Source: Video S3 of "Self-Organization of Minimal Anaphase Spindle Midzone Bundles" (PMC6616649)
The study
The authors mix purified proteins in a flow chamber, with no cells, and use microscopy and computer simulations to ask how the crosslinker PRC1 and the motor KIF4A affect microtubules that nucleate freely in solution. PRC1 was already known to prefer crosslinking antiparallel microtubules; KIF4A is a plus-end-directed kinesin that can bind PRC1.

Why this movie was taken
It compares two PRC1 concentrations at one KIF4A concentration. Human PRC1-Alexa546 is green, human KIF4A-mBFP (50 nM) is blue, and pig brain Alexa647-tubulin (12.5 µM) is red; overlapping colours mix towards cyan, yellow or white. Two panels play side by side. The panels carry no condition label; following the caption order, left is 5 nM PRC1 and right is 50 nM PRC1. Triple-colour TIRF microscopy at 30°C; nothing is anchored to the glass, but methyl cellulose keeps objects near the surface. The printed clock runs from 0 to 37 min; the caption counts time from the temperature shift that starts nucleation. Scale bar 10 µm.

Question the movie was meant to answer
Does the amount of PRC1 change what the microtubules, PRC1 and KIF4A form over time, and if so, how?

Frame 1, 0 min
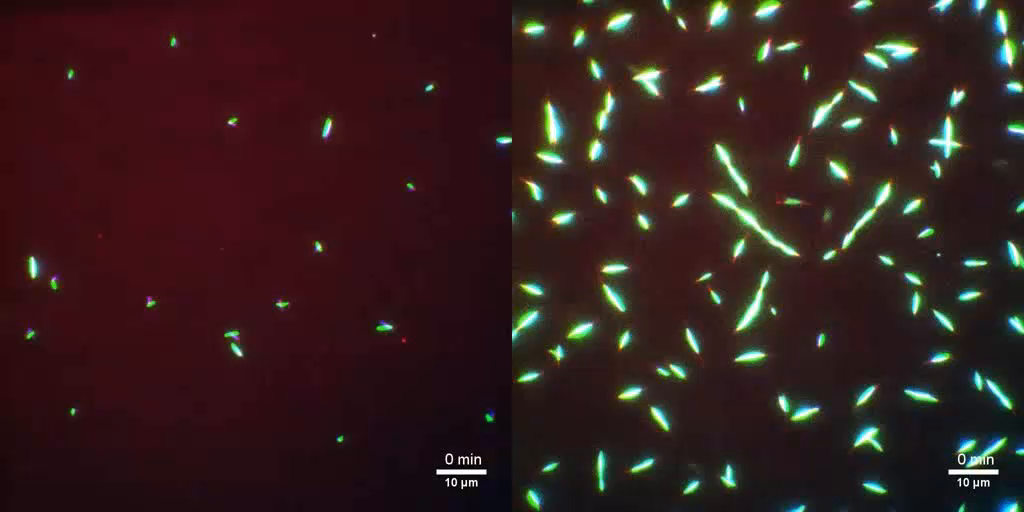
This is a minimal cytoskeleton with no cells, centrosomes or seeds. Tubulin nucleates microtubules in solution, and dimeric PRC1 crosslinks them, preferring antiparallel pairs. KIF4A walks toward plus ends and binds PRC1, so it concentrates where PRC1 does. In earlier work this pair slid antiparallel microtubules apart and KIF4A suppressed microtubule dynamics, which helps keep overlaps short, as in the anaphase midzone [PMC6200392]. Motor and tubulin are matched here, so the test is whether crosslinker dose alone changes what assembles.

Assembly is already under way at clock zero. At 5 nM PRC1, only about 20 short particles, mostly 2–4 µm long, carry PRC1, nearly all with KIF4A, amid a haze probably of unpolymerised tubulin. At 50 nM, roughly 90 tapered bundles or short chains, mostly 3–7 µm long, hold PRC1, KIF4A and tubulin together. More crosslinker probably captures and stabilises young microtubules sooner, although chamber timing could contribute. PRC1 still coats these bundles almost end to end, with hardly any bare tubulin at the tips, so the microtubules presumably overlap over most of their length; polarity is not visible. A few bundles already lie end to end in chains up to about 23 µm long, suggesting that their tips can be crosslinked to one another.

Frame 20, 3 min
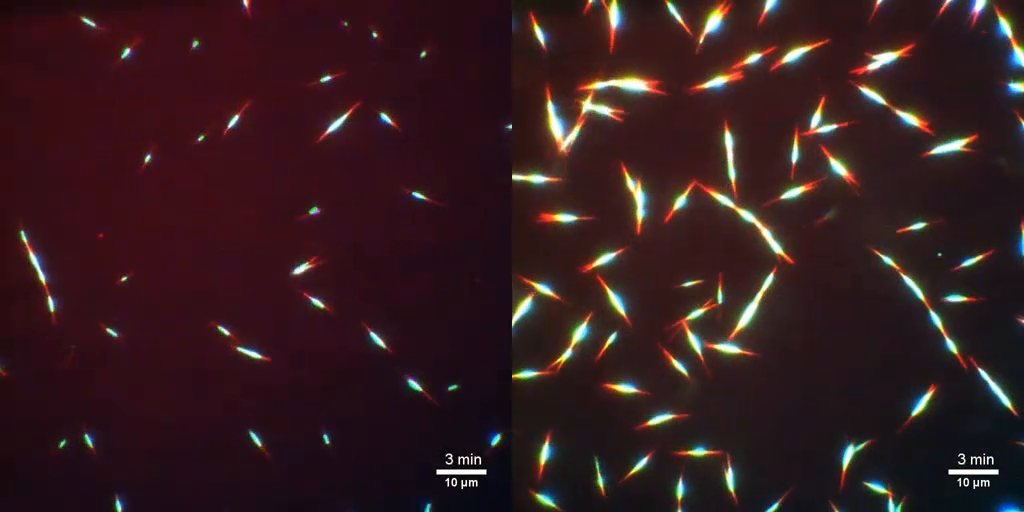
The bundles are acquiring a crosslinked centre and bare arms at both doses. At 50 nM, PRC1 coats nearly the whole bundle at first, then tubulin-rich tips lengthen beyond it on both sides, often splaying into several fibres, while KIF4A is strongest mid-body and PRC1 reaches somewhat further toward the arms. KIF4A sliding antiparallel microtubules apart would push minus ends outward and keep plus ends central. Sliding is not required, though: in a companion movie with PRC1 alone, bundles also keep PRC1 in the middle while bare arms grow, so polymerisation at the free ends can produce this shape. Outward-facing plus ends fit less well here, since KIF4A should then gather at the tips; growth of outward minus ends remains possible.

At 5 nM, more bundles appear, from about 20 to 30, and similar arms become clear only after about 2 min, so low PRC1 delays this organisation without preventing it. Bundles also join end to end: separate 50 nM bundles align into a long chain, and a shorter one forms at 5 nM. Each chain retains several PRC1/KIF4A-rich centres, so joining has not merged the overlaps.

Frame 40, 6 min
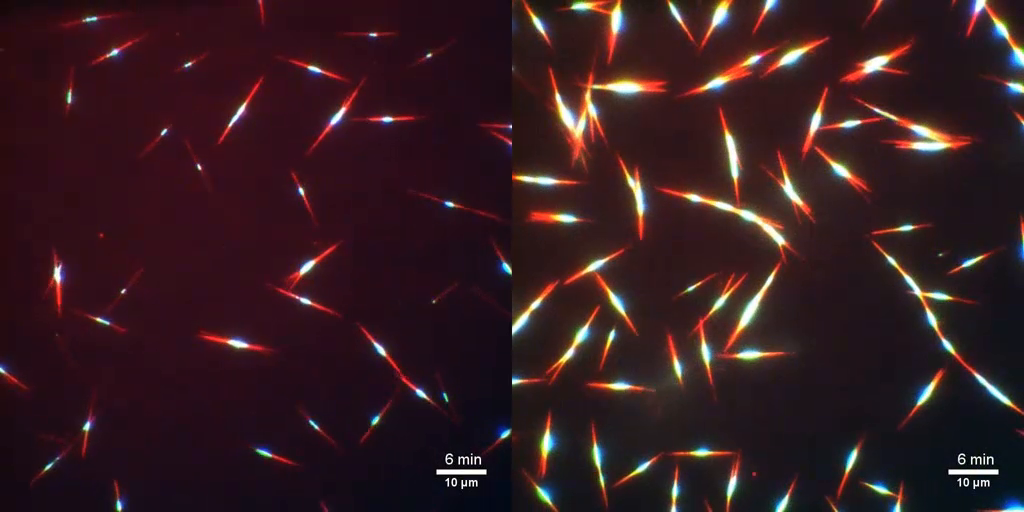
Low-PRC1 bundles are merging into single centres, while high PRC1 keeps its bundles distinct as they join. At 5 nM, PRC1 and KIF4A zones shorten modestly, often by about a fifth, as tubulin-rich arms grow on both sides, giving bundles up to about 15–20 µm long. The haze of presumably free tubulin also dims, consistent with polymerisation feeding the arms, although bleaching could contribute.

Linked bundles now behave differently. At 5 nM, three neighbouring pairs draw alongside and fuse into one centre, each within about a minute, and the earlier chain buckles, folds and gathers its arms around one compact focus, so joining there no longer preserves separate overlaps. KIF4A bridging neighbouring arms probably walks toward both sets of plus ends and pulls their centres together.

At 50 nM, a bundle swings into line with a chain and another chain lengthens, but their centres stay separate and PRC1 still spreads into the arms. More crosslinks probably resist sliding and stiffen the junctions.

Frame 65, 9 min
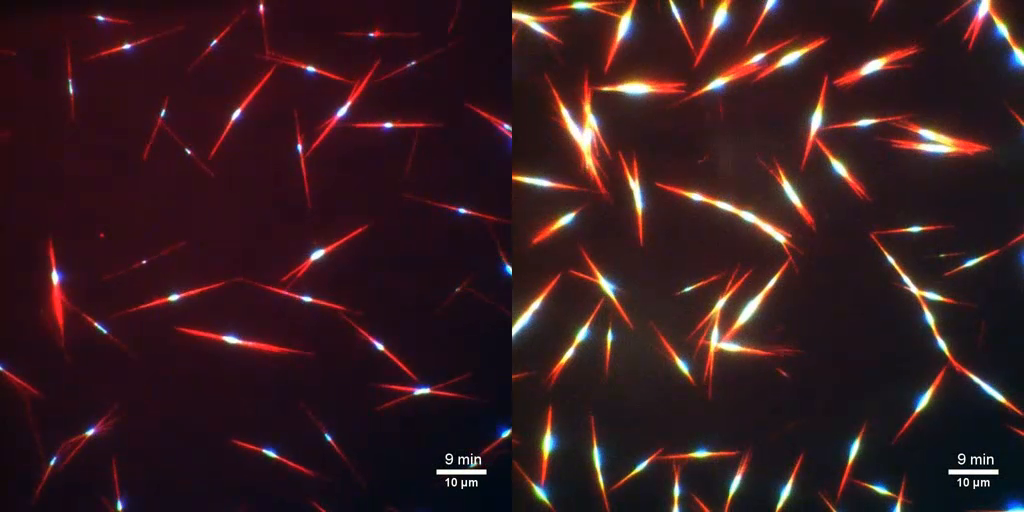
At 5 nM PRC1, the bundles lengthen fast while their overlaps go on tightening. Tracked bundles go from about 13–19 to 22–27 µm, yet their PRC1/KIF4A zones shrink or hold, ending at roughly 1.5–4.5 µm, longest in the thickest bundle. Motor-driven sliding would narrow the overlap like this, with KIF4A keeping plus ends central. New tubulin could enter at those plus ends and be exported by sliding, or add at exposed minus ends on the arm tips; KIF4A is known to suppress microtubule dynamics [PMC6200392], which favours the tips, but nothing here marks the growing end. At 50 nM, most arms lengthen less, by a few micrometres, and the PRC1/KIF4A bodies keep their length, consistent with dense crosslinks braking sliding: with purified proteins, more PRC1 at fixed KIF4A slowed sliding several-fold [PMC6200392].

Arm contacts again lead to fusion at low PRC1: a bundle touching the end of a linked pair is reeled in within about a minute, leaving one focus with four crossed arms. Another bundle, probably settling from solution, appears within seconds at about 8 min and meets a neighbour's arm tip, but that contact has not contracted.

The 50 nM chains hold their separate centres. The contrast is not absolute, because one tip-linked neighbour there is also drawn in and joins centres, so resistance may depend on how the bundles meet.

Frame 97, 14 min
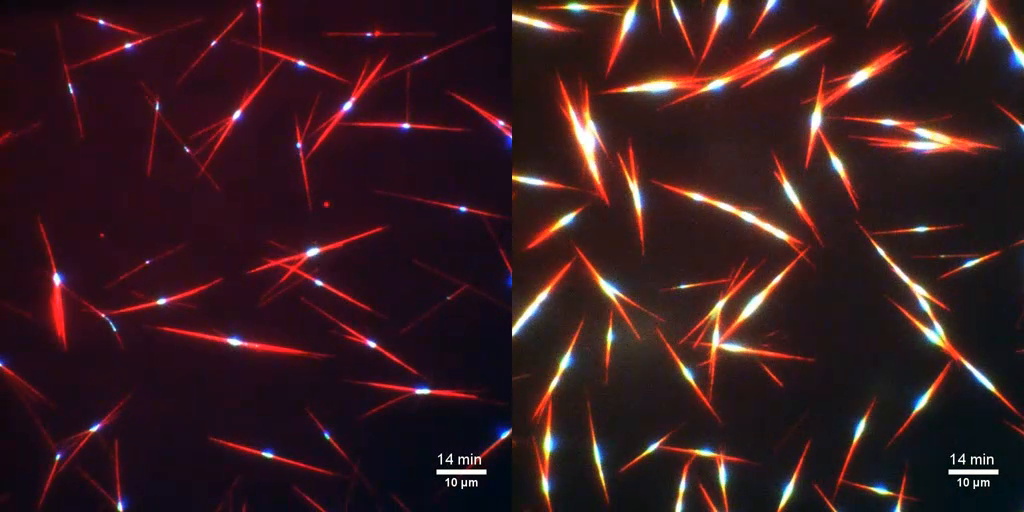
Tubulin keeps adding length at both doses. At 5 nM PRC1, the longest clear bundle grows from about 26 to 35 µm around an unchanged overlap of about 4 µm, nearly 1 µm per minute on each arm. Such growth around a fixed centre fits either sliding that exports new polymer as it forms or addition at the outer arm ends. Thinner bundles narrow their overlaps only slightly more, to about 1.5–2 µm, as if compaction is nearing its limit. The 50 nM bundles now gain length too, several reaching 23–26 µm, so high PRC1 does not stop arm growth, although PRC1 and KIF4A still occupy long bodies.

Contact does not guarantee fusion, even at low PRC1. The arm-tip pair left uncontracted earlier lets go, and one partner swings toward another neighbour within about a minute, then stalls with crossed arms and separate centres. Probably too few crosslinks, or poorly aligned ones, give KIF4A little to pull on. The earlier four-armed focus instead draws its arms closer to parallel, as expected if crosslinks zip them together.

At 50 nM, one long chain survives intact, but members of another slip partly side by side, so some junctions yield. New contacts also extend this linked network.

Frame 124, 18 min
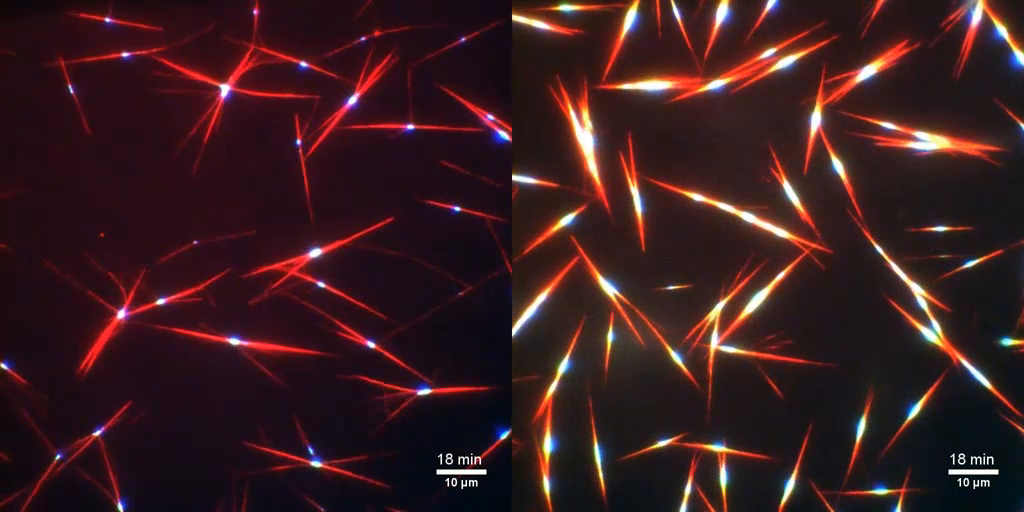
KIF4A and PRC1 are now gathering whole bundles into star-shaped assemblies at 5 nM PRC1. A bright bundle arrives among its neighbours at about 15 min, probably settling from solution. Once their arms touch, its overlap, a neighbouring bundle's and two faint ones collapse within roughly two minutes into a single PRC1/KIF4A focus with many radiating arms. A second bundle first reels in a small PRC1-rich neighbour, then steadily closes the gap to its next linked partner from about 18 to 8 µm, at 3–4 µm/min, while that partner hardly moves. Such directed approach fits motors walking toward plus ends along shared arms better than diffusion. In a third pair the smaller bundle jumps in, but its overlap stops just beside the larger one. The foci are presumably plus-end-rich, with minus ends outward, though polarity remains unmarked. One crossed pair still does not fuse, so contact alone is not enough.

At 50 nM, chains and linked clusters barely rearrange: overlaps shift by only about half a micrometre and remain separate and long. Abundant PRC1 crosslinks probably resist the sliding needed to merge them.

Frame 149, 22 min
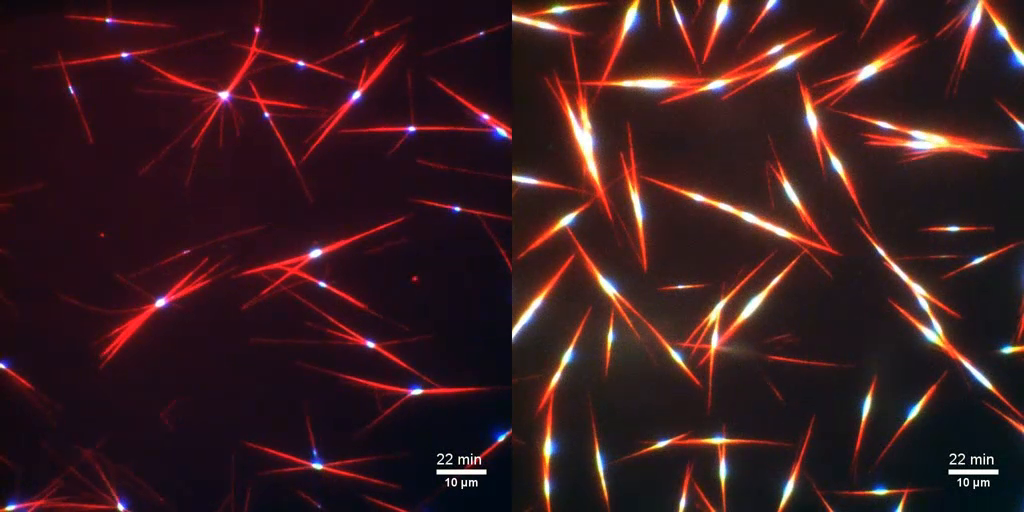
At 5 nM PRC1, KIF4A completes one fusion and drives another. The linked centres left about 8 µm apart close to one PRC1/KIF4A focus in under a minute and a half, at 5–6 µm/min, faster than their earlier approach. Their disordered arms then gather into two opposed fans. Motors walking along shared arms probably do the pulling; afterwards PRC1 zips neighbouring arms together, so a star can relax toward a bipolar bundle. At the field's lower-left edge, three arm-linked bundles collapse together: one overlap travels about 15 µm in just over a minute into a neighbour that does not move, and the third follows within half a minute. At the top star, a neighbouring bundle swings from about 18 to 9 µm away in under a minute, then stalls with its overlap separate. Another crossed pair also persists, so convergence remains conditional on the contact. One very long bundle blurs and vanishes within seconds, probably leaving the near-surface layer since nothing anchors it, rather than depolymerising.

At 50 nM, the architecture is almost frozen while arms lengthen slightly. One bundle rotates into line with its neighbour, but their centres stay about 10 µm apart, which again suggests that dense crosslinks permit alignment while resisting merger.

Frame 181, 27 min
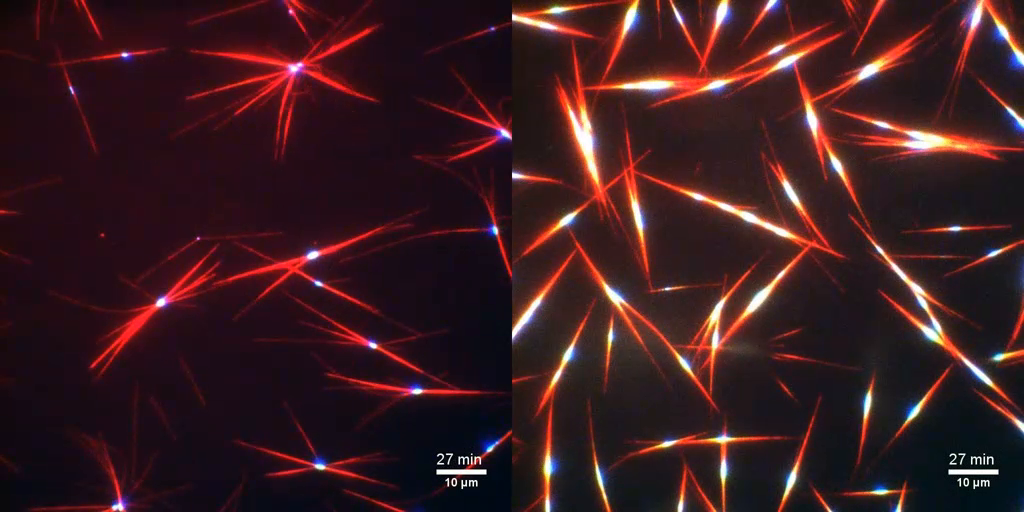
KIF4A is collapsing a whole neighbourhood into one aster-like star at 5 nM PRC1. The top star and its neighbours creep together until about 24 min. One large bundle then closes from roughly 25 to 12 µm in under a minute and has fused by 26 min. At least three neighbouring overlaps join, the last as a separate spot beside the main focus before merging almost completely. The star itself moves about 15 µm, as expected if motors pull unanchored partners toward each other. Its acceleration probably reflects growing contact between arms, which recruits more motors and crosslinks. The top star's stalled neighbour is among those absorbed, so that stall was only a pause. Long-range reeling recurs elsewhere: a bundle is drawn about 18 µm into the cluster at the field's right edge, and at the lower-left edge two overlaps that entered from outside travel about 20 µm into the fused focus there at roughly 5 µm/min. The crossed central pair still holds apart.

At 50 nM, centres scarcely move and no clear fusion is evident, even where splayed arms make new crossings. Contact is therefore plentiful there, and dense PRC1 probably resists the sliding that would convert it into fusion.

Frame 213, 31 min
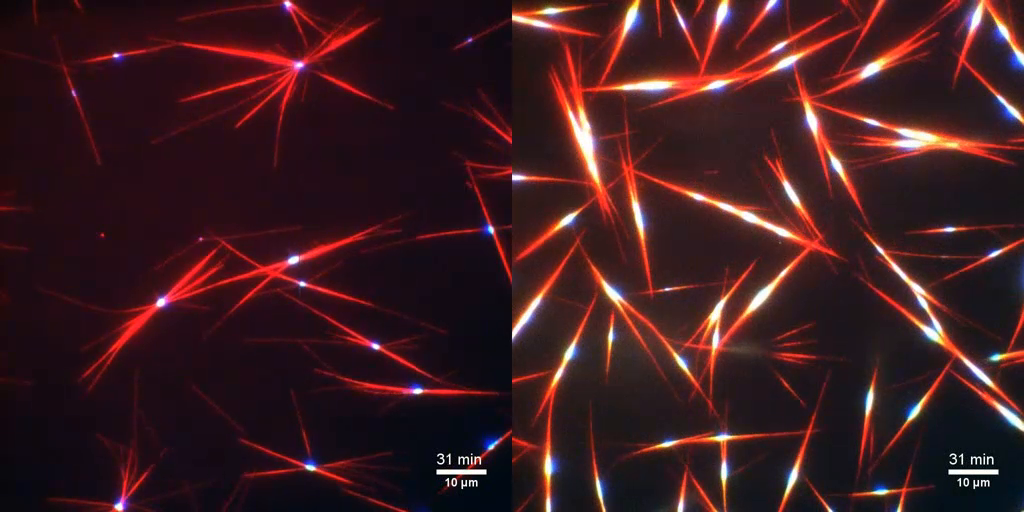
At 5 nM PRC1, the long-resistant crossed pair makes one abrupt step toward the large two-fan bundle beside it. At about 30 min both overlaps jump together by nearly 5 µm within a minute, closing the brighter one from about 33 to 28 µm where their arms cross, and then they stop. The two overlaps keep their spacing, so the pair travels as a unit and does not merge. Because the two-fan bundle does not move, a brief KIF4A pull along shared arms, the sudden release of a stuck contact or a local jostle could each explain a step that is not sustained.

Crosslinking also tidies earlier fusions. The top star's last separate spot joins its PRC1/KIF4A focus, and two adjacent arms zip into one. Near the field's right edge, a bundle's splayed arm closes into a straight fibre that meets the neighbouring cluster's arms, but its overlap barely moves. That cluster's focus slides out of view, so any merger there is hidden.

At 50 nM, arms lengthen slightly while the overlaps stay long and fixed, again consistent with dense crosslinks locking the network.

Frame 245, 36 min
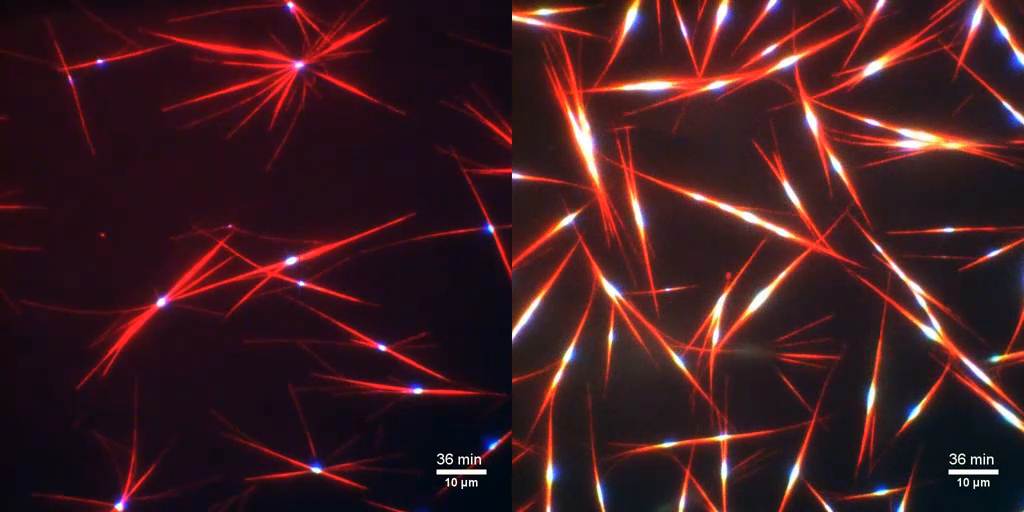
Two bundles beside the top star at 5 nM PRC1 now close on each other. Their overlaps had stayed about 13 µm apart for over ten minutes, edge in by about a micrometre at 32–33 min, then go from roughly 11 to 7 µm between 34 and 36 min as their arms cross, and both partners move. KIF4A working between two unanchored bundles would do this, though drift is not excluded, and the overlaps remain separate. By contrast, the long-resistant pair stays about 28 µm from its two-fan neighbour with no further step.

The top star keeps its single focus while its arms lengthen slightly.

At 50 nM, arms extend past junctions without moving their PRC1/KIF4A-rich bodies, whose centres shift only about 0.2 µm. One bundle gains over 10 µm of visible arm within about a minute, probably too fast for polymerisation, so the arm likely settled into the imaged layer.

PRC1 dose therefore changes the end state here: compact foci and stars at low PRC1, a locked network of long overlaps at high PRC1, probably because denser crosslinks resist sliding.

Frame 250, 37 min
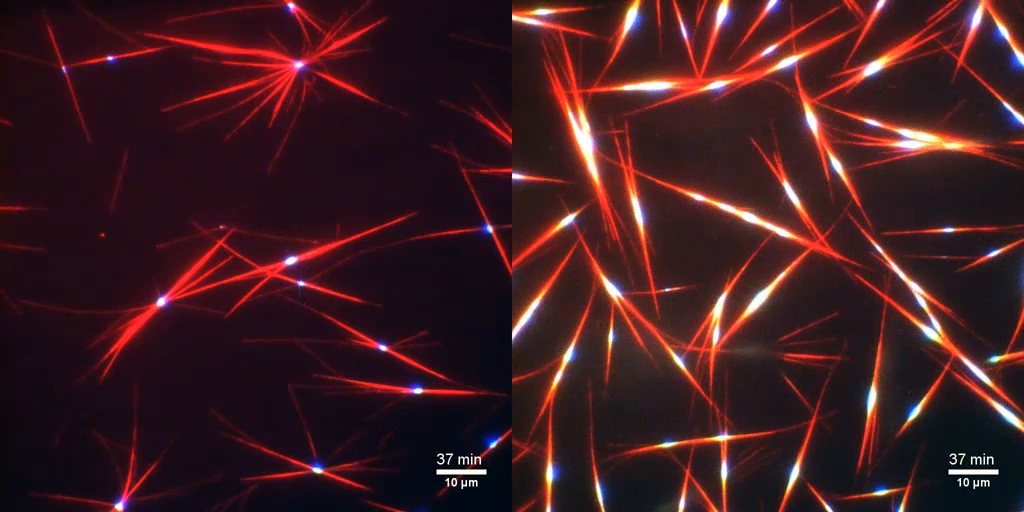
At 5 nM PRC1, the bundles near the top star lose ground: their overlaps part from about 7 to nearly 10 µm, although an arm of one still reaches the other's overlap. A reversal this quick argues against steady motor pulling: thermal motion of unanchored bundles could explain both movements, or a weak KIF4A-crosslinked contact may have slipped. A thin microtubule or bundle about 12 µm long, with no obvious PRC1 or KIF4A, also appears within seconds nearby, probably settling from solution rather than nucleating there. The top star and the two-fan bundle keep their single compact foci, and the resistant crossed pair stays put.

At 50 nM, the network is unchanged, with PRC1 and KIF4A still in long, separate overlaps despite many arm contacts. At this fixed KIF4A concentration, the final states thus differ with PRC1 dose: sparse compact foci with long arms and occasional stars, or a dense, locked network. Resistance to sliding from abundant crosslinks remains the likely cause, but these frames do not measure it.

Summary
Tubulin nucleates microtubules freely, PRC1 crosslinks them, and KIF4A, which walks to plus ends, collects with PRC1 in a central overlap. Antiparallel sliding probably tightens that overlap as tubulin adds length, though polarity and the growing ends are unmarked.

At clock zero, 5 nM PRC1 shows only about 20 short particles, while 50 nM already shows roughly 90 bundles coated end to end with PRC1 and KIF4A. By 3 min, both doses have crosslinked centres with tubulin-rich arms. At 5 nM, the PRC1/KIF4A zones tighten through 9 min and then nearly plateau, while whole bundles reach 20 µm or more. Bundles whose arms touch often, but not always, fuse: pairs from about 4 min, stars from about 15 min, and several neighbours collapse into one large star around 24–26 min. Another fused group zips into two opposed fans by 22 min.

At 50 nM, bundles join into chains and clusters. A few neighbours merge or slip early, but after about 18 min overlaps stay long and nearly fixed while arms lengthen.

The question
Yes: PRC1 dose changes what forms. Low PRC1 gives sparse bundles with compact spots (KIF4A about 2–4 µm) and long arms (9–18 min), some of which fuse into stars (18 and 31 min). High PRC1 gives many bundles early (0 min), then a crowded network of chains whose individual overlaps are longer (KIF4A about 3–6 µm, PRC1 about 5–10 µm) and stay separate (9–37 min).

The movie answers "whether" clearly for these two fields, but "how" only partly. Dense crosslinks resisting KIF4A-driven sliding is the likeliest explanation, and with purified proteins a fivefold rise in PRC1 at fixed KIF4A slowed sliding about fourfold [PMC6200392]; here sliding and drag are not measured. PRC1:KIF4A ratio, bundle number and crowding change together with dose, there is one field per condition, and the panel assignment rests on caption order.

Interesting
1. At 5 nM, most overlaps shorten to about 1–3 µm (about 4 µm in the thickest bundle) and then nearly stop, while bundles lengthen severalfold. Sliding may stall as the overlap crowds, as colliding plus-end clusters of PRC1 and KIF4A do elsewhere [PMC6200392]. Arms could then lengthen at outer minus ends, or sliding could export new plus-end polymer; bare arms also grow with PRC1 alone, so arms by themselves do not prove sliding. I am moderately confident in the compaction, though bright signals are clipped, and unsure of the growing end. Photobleached marks on arms, polarity-marked microtubules and a motor-dead KIF4A would test it.

2. Fusion is conditional and can accelerate: one crossed pair holds for over 20 min, while another bundle closes about 12 µm in under a minute. Shared-arm number or polarity may set the pull. The conditionality is clear, but the cause is a guess, and drift moves some bundles. Polarity-marked microtubules and optical-trap force measurements on paired bundles could separate these.

3. At 50 nM, PRC1 extends about 1–3 µm beyond the KIF4A-rich core in well-separated bundles, whereas at 5 nM the two zones nearly coincide and PRC1 ends slightly narrower. KIF4A may be limiting at high PRC1, or PRC1 may bind parallel or single microtubules outside the overlap. I am fairly sure of the pattern but not the cause, because bright signals are clipped. Unsaturated line profiles and a KIF4A titration at fixed PRC1 would test it.

